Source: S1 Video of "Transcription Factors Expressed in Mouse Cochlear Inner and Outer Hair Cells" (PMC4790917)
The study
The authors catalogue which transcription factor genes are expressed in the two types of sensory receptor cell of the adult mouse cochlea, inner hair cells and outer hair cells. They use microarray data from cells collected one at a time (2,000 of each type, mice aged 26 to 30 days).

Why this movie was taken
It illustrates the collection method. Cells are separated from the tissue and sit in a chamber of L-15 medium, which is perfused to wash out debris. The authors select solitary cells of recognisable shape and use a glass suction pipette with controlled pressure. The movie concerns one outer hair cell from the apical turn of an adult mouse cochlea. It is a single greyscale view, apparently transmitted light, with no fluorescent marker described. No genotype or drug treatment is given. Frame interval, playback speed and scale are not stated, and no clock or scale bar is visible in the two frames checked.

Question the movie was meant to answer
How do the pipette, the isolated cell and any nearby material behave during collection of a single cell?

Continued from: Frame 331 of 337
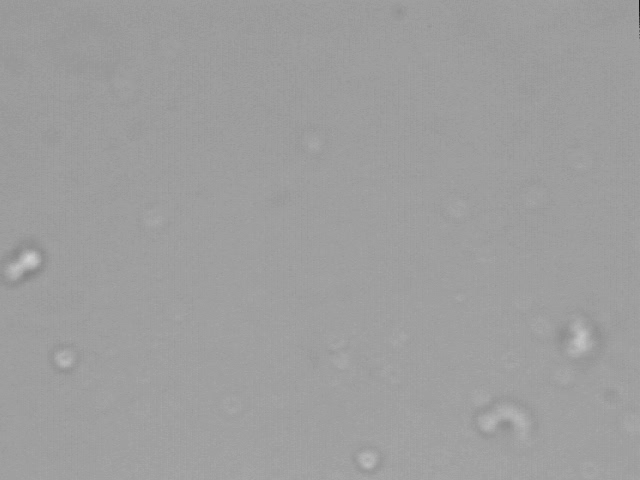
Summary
An outer hair cell amplifies sound by changing length through prestin. Here it is isolated, and suction moves it passively so its RNA can be collected. The movie is a series of about two dozen images, each shown repeatedly, so apparent pauses say nothing about the cell and true speeds are unknown. No cell is recognisable at frame 1. By frame 25 a solitary cylinder with a basal nucleus and flared apical end lies outside the pipette, with a round body nearer the mouth; their arrival is unseen. At frame 35 the round body has gone and a defocused round shadow, probably the same body, lies deep in the pipette; it moves farther in at frame 45 and is then lost from view. Between frames 35 and 95 the cell approaches and turns, its apical end moving about twice as far as its base from frame 55 on. The turn partly reverses at frame 125. At frame 135 the cell is moving fast; by frame 172 it is entering apical end first, and by frame 175 it is inside. It moves about two cell lengths deeper at frame 185 but only a third at frame 195, probably because suction was eased. Refocusing by frame 235 shows that its cylindrical form survived entry, and it drifts partway back toward the mouth. The pipette is withdrawing at frame 283 and gone by frame 331, almost certainly with the cell. No clear prestin-driven shortening, swelling or rupture is seen.

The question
The movie answers this partly. Capture is clear: the cell is carried toward the pipette, turns and enters apical end first (frames 45, 137, 172 and 175), then travels deeper (185, 195). The pipette stays in place during capture and later withdraws (283, 331). Its pressure is only inferred from movement of the cell and the round shadow. Settled debris stays behind, including a two-lobed body beside the glass (45, 172, 331). Selectivity is incomplete, however: the round body at the mouth was probably drawn in first (35, 45), a knob on the cell's base probably went in with it, and a rod attached to the glass left with the pipette. The cell's arrival, expulsion, membrane integrity and RNA purity are not shown.

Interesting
1. The cell turned apical end first, but not steadily: its base briefly caught up before the final swing. Converging flow could explain the turn; uneven floor contact, rolling or fluctuating suction could explain the reversal. Confidence is high in the motion, low in its cause. Beads could map the flow, and cells starting in opposite orientations or on non-adhesive glass would separate the explanations.

2. Two things probably entered besides the cell: a suspended round body, swept in early, and a small knob on the cell's base. The knob could be a nerve terminal, supporting-cell remnant or bleb of the cell's own membrane; the round body could be a rounded cell or debris. Confidence is fairly high that both entered, low in what they are. Refocusing inside the pipette before expulsion and staining for synaptic and Deiters' cell markers could identify them; comparing RNA from samples with and without such bodies would test contamination.

3. The cell kept straight sides and near-constant length, then regained a sharper cylindrical outline inside the pipette. Its turgor and lateral wall may withstand gentle suction. Confidence is high in gross shape, low in health. Dye exclusion, voltage-evoked length changes and RNA integrity before and after capture would test this.

